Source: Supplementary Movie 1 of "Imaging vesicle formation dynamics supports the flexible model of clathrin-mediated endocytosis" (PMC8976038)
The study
The authors use STAR microscopy, a two-wavelength TIRF method, to follow clathrin build-up and the shape of the clathrin coat together in living cells.

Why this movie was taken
It is part of the basic description of the method. A Cos-7 cell (monkey fibroblast-like) expresses clathrin light chain A carrying both EGFP and iRFP713; cells were serum-starved, then given EGF just before imaging. Top: overlay of TIRF 488 (EGFP, cyan) and TIRF 647 (iRFP713, magenta), showing clathrin near the coverslip. Bottom, 'Curvature' (fire colours): Δz, the axial position of the tagged clathrin calculated from the 647/488 ratio, relative to the average of the first ten images; brighter presumably means larger Δz. Insets enlarge the boxed region. Small solid or dotted squares are marks added by the authors' event-sorting software. Images were acquired every 0.3 s; the printed clock runs 0 to 298.8 s, about 1 s per movie frame. Scale bars 20 µm, inset 5 µm.

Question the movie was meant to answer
How does the curvature signal behave where clathrin accumulates, and does it differ between sites?

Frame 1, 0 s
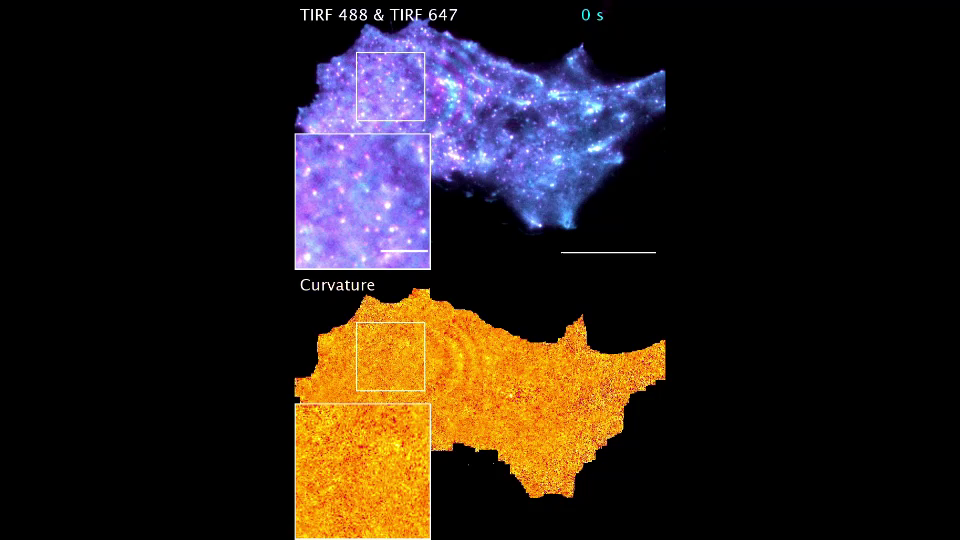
This Cos-7 cell takes up receptors through its basal membrane by clathrin-mediated endocytosis. From other work, adaptors such as AP2 bind PI(4,5)P2 and cargo and recruit clathrin triskelia, which assemble into a lattice. The membrane bends into a pit, dynamin cuts the neck, and Hsc70 with auxilin strips the coat, often within about a minute or two. Whether clathrin bends as it assembles or first builds a flat lattice is the open issue. Both tags sit on the same light chain, and the 488 evanescent field fades faster with height, so clathrin rising off the coverslip loses EGFP signal faster than iRFP713 and the ratio climbs. EGF after starvation should activate its receptors and supply cargo, though neither is labelled.

The cell is already endocytically equipped: many discrete clathrin puncta, at mixed and unknown stages, stand above a diffuse, probably largely unassembled pool. Larger EGFP-rich patches near some edges may be plaques or closely adherent membrane. Δz shows no clear spots at these puncta because it is referenced to the first ten images (about 3 s), so pits already curved read near zero. The arc-shaped bands probably come from illumination interference, not coat shape.

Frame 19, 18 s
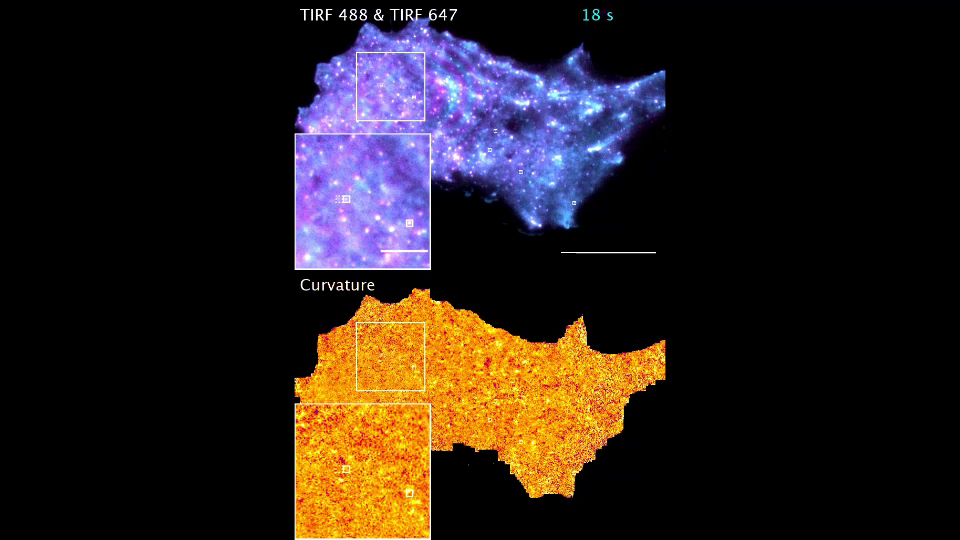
The cell is starting new clathrin coats among older ones, and one can be followed from near its beginning. At the marked site in the lower right of the enlarged region, a faint punctum at 6 s becomes distinct by 18 s, probably as triskelia join a growing lattice. Δz beside it starts to climb at about 14-16 s. If that lasts, this coat is leaving the coverslip within about 12 s of detection, while still gaining clathrin, which would fit bending during assembly. The authors give solid marks to events they classify as curved and dotted marks to flat ones, judged over each whole event. A dotted site left of centre, marked from about 9 to 20 s, gains some clathrin with no Δz rise; the solid site beside it, picked up by about 15 s, shows none yet either.

Across the cell, Δz has become more mottled, with small high and low patches. Some highs may be newly bending coats. Several compact lows in the enlarged region lie where clathrin puncta of the first seconds have already gone, so they are probably pits that were curved at the start and have since left or uncoated; noise and membrane height fluctuations also contribute. The arcs have faded from Δz but persist in TIRF, which supports an illumination origin.

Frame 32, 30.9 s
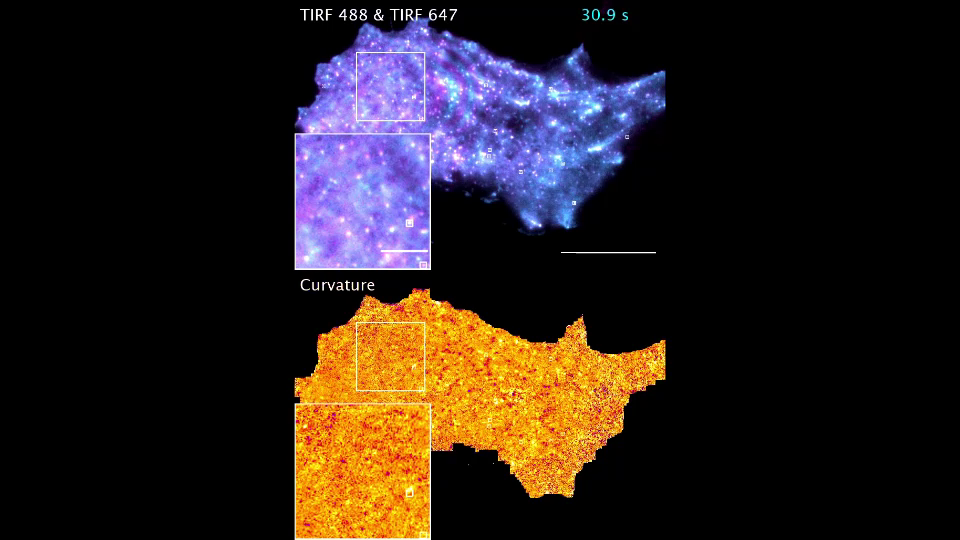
The coat followed in the lower right of the enlarged region now bends convincingly. Its Δz keeps climbing until about 28 s and is still high at 30.9 s, so the early rise seen by 18 s was real rather than noise. Clathrin at the same place also goes on brightening until about 25 s, so bending overlaps with assembly and the signal is not a coat simply leaving. Curvature therefore appeared within roughly 10-15 s of first detection, which argues against a long flat phase at this site. Δz cannot separate deepening of an attached pit from early inward movement of a vesicle.

The other solid-marked site probably makes a smaller, shorter version of the same sequence. Its clathrin brightens from about 15 to 26 s, its Δz rises from background after about 18 s to a modest peak at 23-27 s, and both fall back by about 30 s. That fits a brief pit better than an abortive coat that never bent, and the authors class it as curved, though its Δz is only about twice the local scatter. Newly marked sites elsewhere suggest that initiation continues across the cell, while the larger EGFP-rich patches persist little changed, as long-lived plaques or adherent membrane would.

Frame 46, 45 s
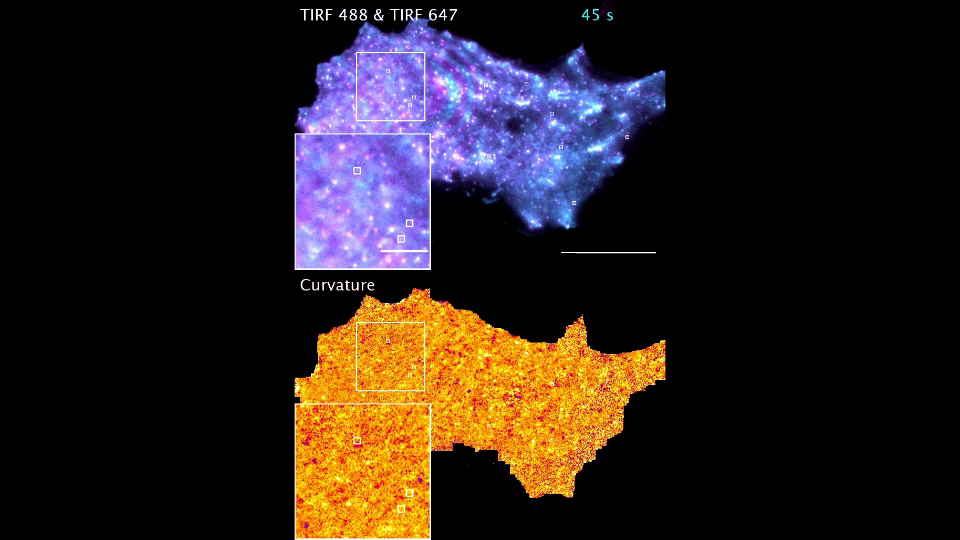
The coat followed since about 6 s has now finished its visible life at the membrane, probably by scission and uncoating. Its clathrin is still distinct at 33 s, drops sharply at 34-37 s, and is essentially gone by about 42 s, giving a lifetime near 35 s. EGFP goes first: within about 2 s it loses more than half its signal while iRFP713 loses about a third, and Δz inside the mark is at its highest at 34-38 s before falling toward background by about 42 s. Because the 488 field fades faster with height, that order is what a coat rising off the coverslip as it leaves would give; plain disassembly in place should dim both tags alike. The later fall in Δz does not mean the pit flattened, since with the coat gone the ratio reports mainly diffuse clathrin. Without dynamin or auxilin markers, scission and uncoating cannot be timed, but clathrin gain with early bending and then rapid loss fits a productive pit.

The solid mark is still in place at 45 s although the coat has gone, so the marks outlast the clathrin and do not measure lifetime exactly.

Two sites newly marked nearby at about 43-45 s show no distinct clathrin or Δz peak yet. The EGFP-rich patches persist.

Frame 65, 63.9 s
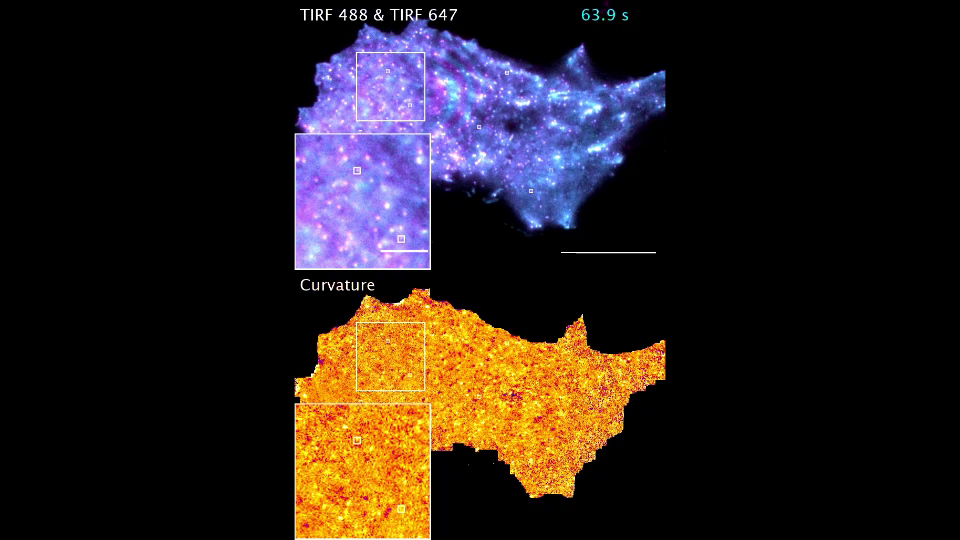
The cell keeps turning over small clathrin sites at its basal membrane, and newer ones begin to show weaker versions of the first coat's sequence. The mark lost in the enlarged region between 54 and 58 s is the first coat's own, lingering well after its clathrin left. Both sites newly marked near 43-45 s are still marked at 63.9 s. The lower one gains clathrin until about 50-54 s and its Δz rises with it, from below background to a modest level by 51-58 s, before both decline by 64 s, probably a small pit that bent as it grew. At the upper one Δz starts low and climbs more slowly, reaching a modest level by about 56-60 s beside faint clathrin, so its bending is less certain. Two more marks at the region's borders last only from about 54 to 60 s.

An unmarked punctum in the upper middle of the enlarged region gains clathrin from about 50 s and carries high Δz from the start, so curved coats are not limited to the marked ones. Several bright puncta stay in place throughout, so they may be slower coats or stable lattices; the EGFP-rich patches also persist. Low Δz clustered near the dim area beneath the cell centre probably reflects membrane height change or weak signal rather than flattening coats.

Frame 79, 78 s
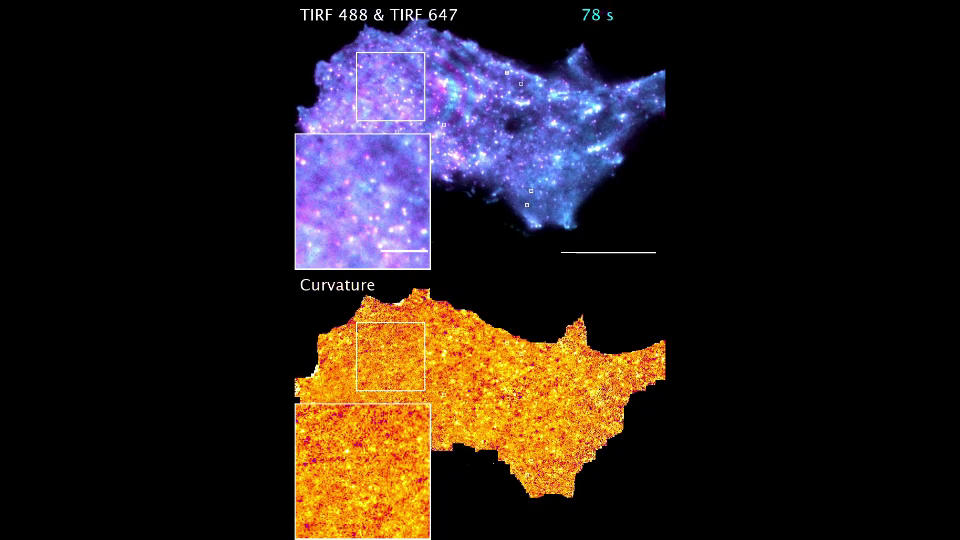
The cell keeps replacing small clathrin sites while its larger assemblies stay put, so coat lifetimes clearly differ between sites. Both sites marked in the enlarged region at 63.9 s lose their marks, one by 66 s and the other by 69 s. The lower had already lost its clathrin and its modest Δz. At the upper one clathrin and Δz are both near their highest at about 64-68 s and have fallen to background by 72 s, so it probably was a small, shallow pit that bent and left rather than a coat that came apart flat. A third site carries a dotted mark, the authors' sign for a flat event, from about 69 to 73 s: its clathrin brightens and fades within about 12 s while Δz stays near background, as a small flat assembly that never bent would do.

Elsewhere, two marked sites, one along the upper margin and one in the lower lobe, persist throughout. The lobe site's Δz stands above its surroundings, while the upper-margin site shows no rise despite bright clathrin. New ones are marked at about 74-78 s, so initiation probably continues. Bright stationary puncta and the EGFP-rich patches also persist, as expected for slow coats or stable plaques.

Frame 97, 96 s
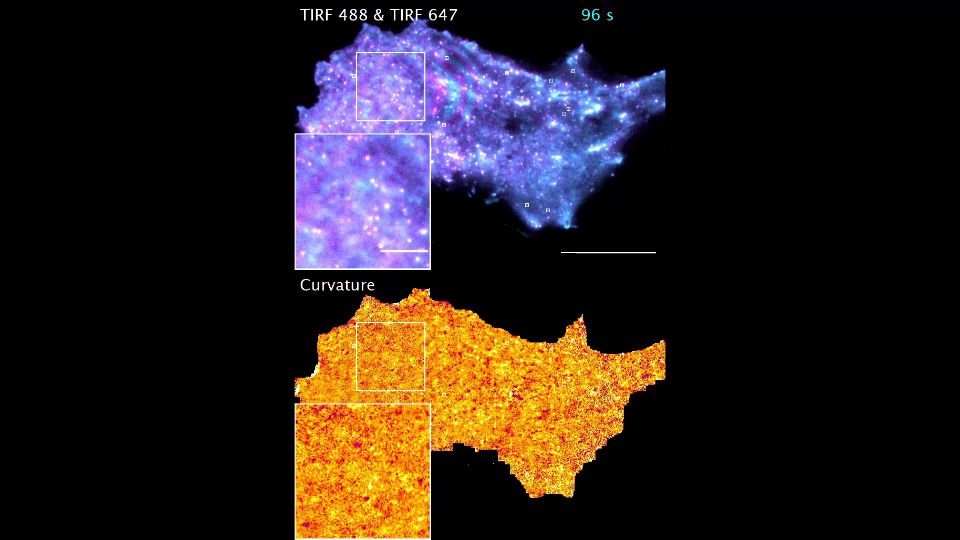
The cell continues to start clathrin sites without any whole-membrane change in coat shape. From about 80 s, new sites are marked in the upper-right projection, along the right-hand arm, in the lower lobe and near the central dim area, so marked sites roughly double by 96 s. Ongoing EGF signalling might contribute, but the marks reflect software selection and are not a direct initiation rate.

Lifetimes still differ. One site near the right edge is marked only from about 80 to 88 s, yet its clathrin and Δz rise together and both fall afterwards, so it was probably a fast pit rather than a cluster that never stabilised. In the upper-right projection Δz climbs while the clathrin stays. The upper-margin site remains, now marked for about 36 s with no Δz rise, whereas of the two lobe sites the older ends by about 80 s and the one left has been marked since about 74 s.

No site is marked inside the enlarged region, where a few compact low-Δz spots are present. They lie where coats stood in the first seconds and have since lost their clathrin, so they probably record initially curved pits that have left, not flat clathrin accumulating. An unmarked punctum in the upper middle keeps both bright clathrin and high Δz throughout, a coat that stays curved or deepens slowly.

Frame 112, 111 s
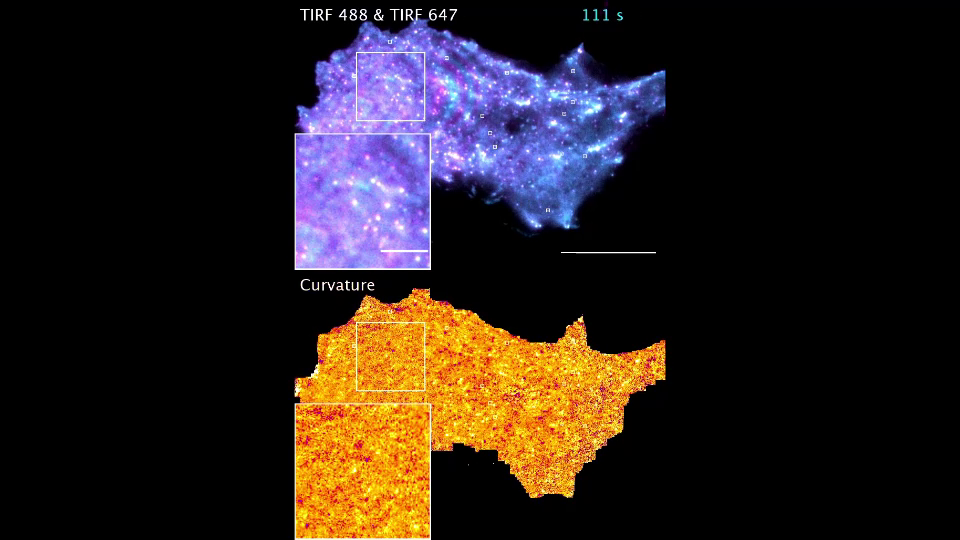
The cell appears to be holding clathrin-site turnover near balance: about six marked sites drop out and about six appear, so the rise in marks noted at 96 s has levelled off at about twelve. The new sites arise on the left side of the dim central area (two by about 104 s, another by 111 s), near the upper-left margin and on the right side of the cell. None yet shows a Δz peak clear of the background, so whether they bend is open.

Lifetimes remain mixed. One of the two lower-lobe sites loses its mark between 108 and 111 s; its Δz was highest around 83-92 s and had already fallen back, so it may have bent weakly and then stalled. The long-followed upper-margin site is still marked after at least 47 s.

In the enlarged region, a short row of puncta has become more prominent, and Δz rises with it: two puncta in the row's right half carry high Δz at about 100-110 s along with their clathrin. These are probably neighbouring coats that curve as they gain clathrin, rather than flat lattices. One low-Δz spot recurs in place there. An initial coat once stood on it and its clathrin has gone, so the spot probably marks a pit that left rather than noise.

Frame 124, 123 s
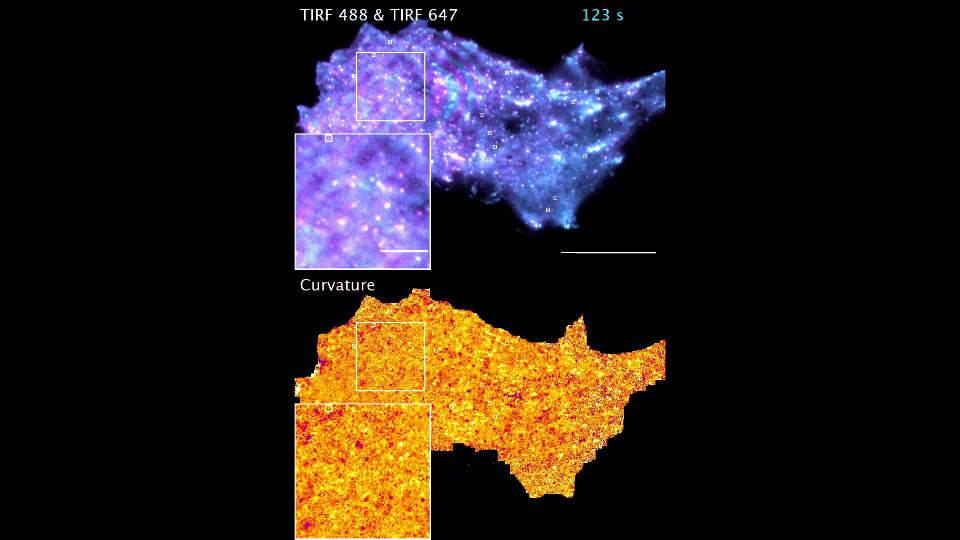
The cell keeps starting and ending clathrin sites at similar rates, and the row of puncta in the enlarged region changes member by member. One punctum in its right half loses clathrin and Δz together over about 108-120 s, so it probably left or partly disassembled. Meanwhile one near the row's middle and one at its upper right gain clathrin from about 112-116 s, and each carries high Δz by 120 s. The broken look at 123 s is therefore asynchronous turnover of neighbouring coats, several of them curved, rather than one flat lattice dimming.

A new site is marked at the upper edge of the enlarged region from about 117 s, but its clathrin is faint and it shows no clear Δz rise after 6 s. Left of the dim central area, one site loses its mark by about 113 s and is marked again in the same place by 119 s. This could be a new coat at a reused hotspot, or simply a tracking gap around one weak coat.

The long-followed upper-margin site is still marked after at least 59 s, nearly twice the first coat's visible life, and has no convincing bending signal.

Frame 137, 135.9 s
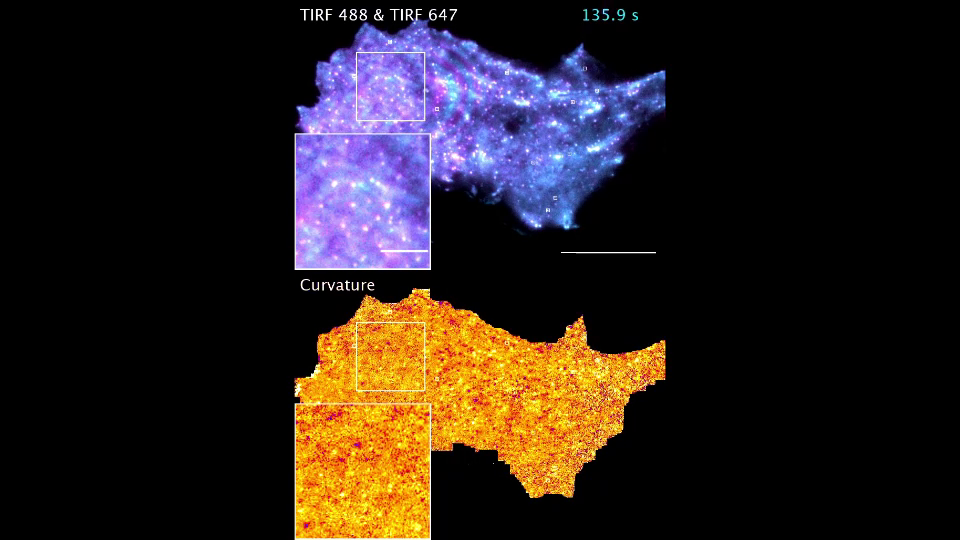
The cell ends a local group of clathrin sites left of its dim central area. Two of these lose their marks by about 127 s, a third by 130 s and a fourth, a little further left, by 132 s. Their Δz sits modestly above its level before and after the marks, which fits small or shallow pits, although each is close to the noise. Replacement begins elsewhere, with a site right of the enlarged region by about 134 s and another in the upper-right projection by 136 s, so turnover continues.

The faint site at the upper edge of the enlarged region drops out between 132 and 134 s, but not before its clathrin becomes distinct and its Δz rises, both highest at about 124-131 s; both then fall quickly, as for a short-lived pit. Along the row, several puncta now hold high Δz with their clathrin, and the one that had dimmed is bright and high again, so these are probably curved coats in different stages. Two low-Δz spots remain in place there, where coats of the first seconds have gone, while broader patches flicker. The upper-margin site, now marked for at least 72 s, still shows no clear rise.

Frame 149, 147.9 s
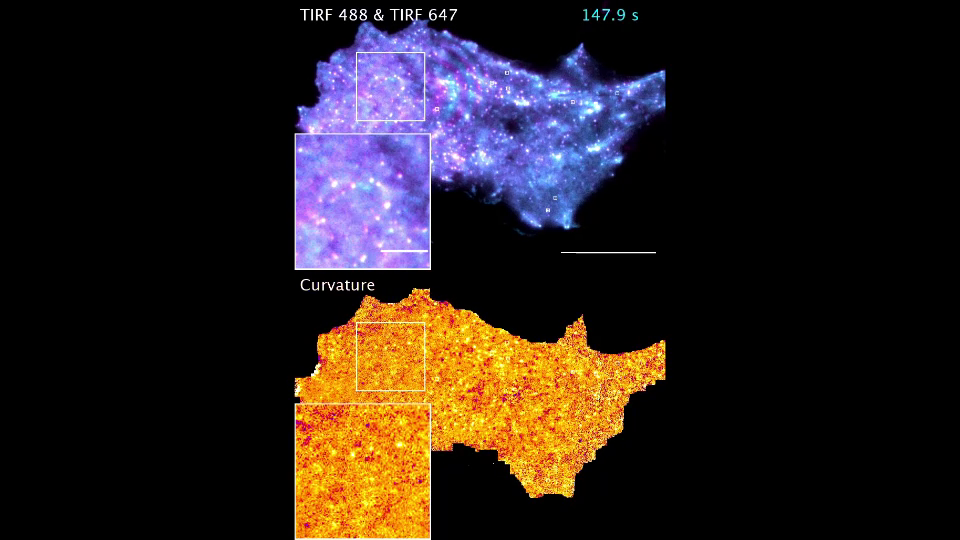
In the enlarged region, several long-lived coats are now probably curved rather than flat. By 147.9 s, compact high-Δz spots coincide with at least three puncta of the row, and a fourth lies over a smaller punctum to its right. All four have stayed high since about 136 s or earlier, with their clathrin in place, so they are neither random noise nor coats simply leaving. They need not have bent late: at the middle and upper-right puncta, Δz has stood high since soon after the clathrin arrived. They differ from the first coat mainly in duration, staying curved for tens of seconds without departing. They may be pits waiting for scission, or successive pits overlapping at one place.

Elsewhere, more marked sites end than begin, from about twelve to eight. Two near the lower centre drop out by about 140-142 s, and the one right of the enlarged region lasts only about 10-12 s, perhaps an unstable cluster or a brief pit. Two new sites appear below the upper margin by about 138 and 142 s, another in the right arm. The upper-margin site persists, now at least 84 s.

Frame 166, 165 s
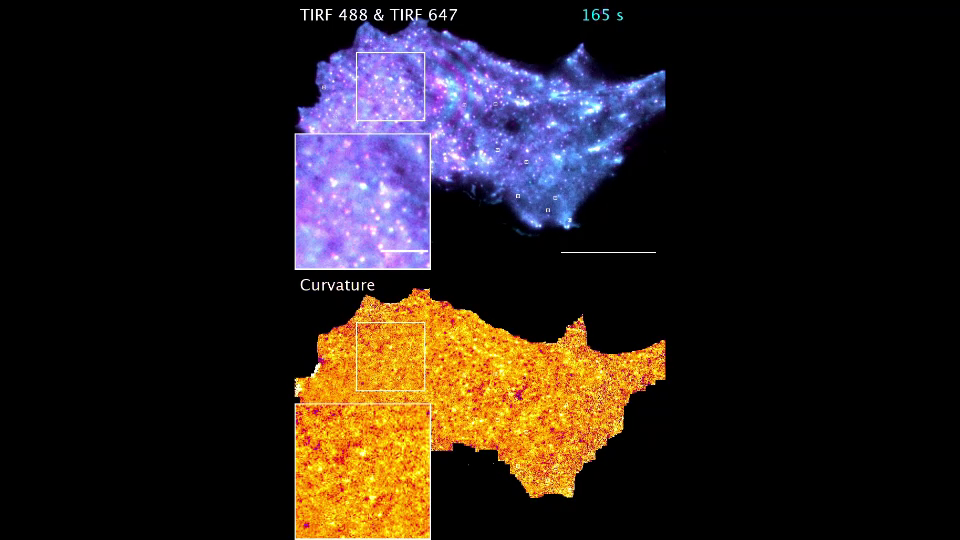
The cell replaces nearly its whole set of marked coats, with turnover roughly balanced: six of eight sites end and seven begin, leaving only the two lower-lobe sites. Among those lost is the long-followed upper-margin site, unmarked by 150.9 s after at least 84 s; its Δz fell rather than rose, so it was probably a slow or failed coat. New sites appear below the dim central area by 156 s and in the lower lobe by 159-162 s.

In the enlarged region, three of the four curved coats seen at 147.9 s now end. Their clathrin and their high Δz disappear together, between about 150 and 164 s, as expected of curved pits that pinch off and uncoat; disassembly in place cannot be excluded. The fourth, at the row's left end, keeps both bright clathrin and high Δz. Clathrin puncta become more distinct in the lower right from about 159 s, and near the row's middle a new punctum gains clathrin and Δz together within a few seconds, peaking at about 164-166 s. A lower-left site marked from about 149 to 161 s follows the same course: clathrin and Δz rise together, peak in the second half of the mark and are gone by about 162 s.

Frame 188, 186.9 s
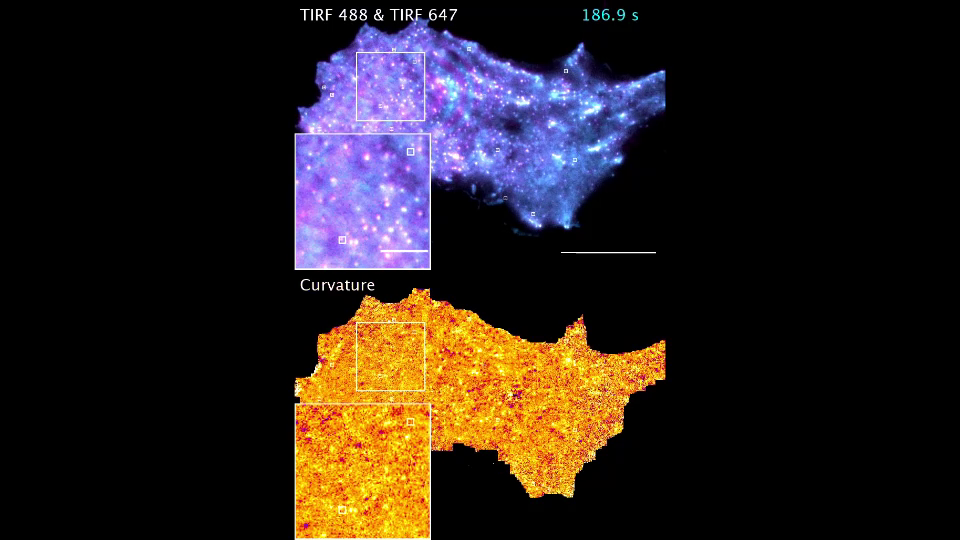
The cell is again renewing most of its marked coats, and new ones outnumber those lost, about nine sites becoming thirteen. In the lower lobe, the sites marked at 165 s end one after another by about 183 s. At two of them Δz stands well above its level before and after while clathrin is present, so they were probably curved coats that left, and a replacement is marked there by 183 s. Most new sites arise toward the left side and upper margin, others in the upper-right projection and to the right. This is probably asynchronous local turnover, not a cell-wide response.

In the enlarged region, a site near the upper-right corner is marked by about 176 s. Its clathrin is faint, and Δz is high there at first but back at background by 186.9 s, so any bending was brief. A lower-left site, marked by about 178 s, gains clathrin with no Δz rise of its own, although the authors class it as curved; adjoining puncta just right of it gain clathrin and Δz together by 183-187 s, making them better candidates for curving coats. The row's 165 s peak was brief: its clathrin and Δz had both dropped by about 170 s. The coat at the row's left end stays bright and high in Δz throughout.

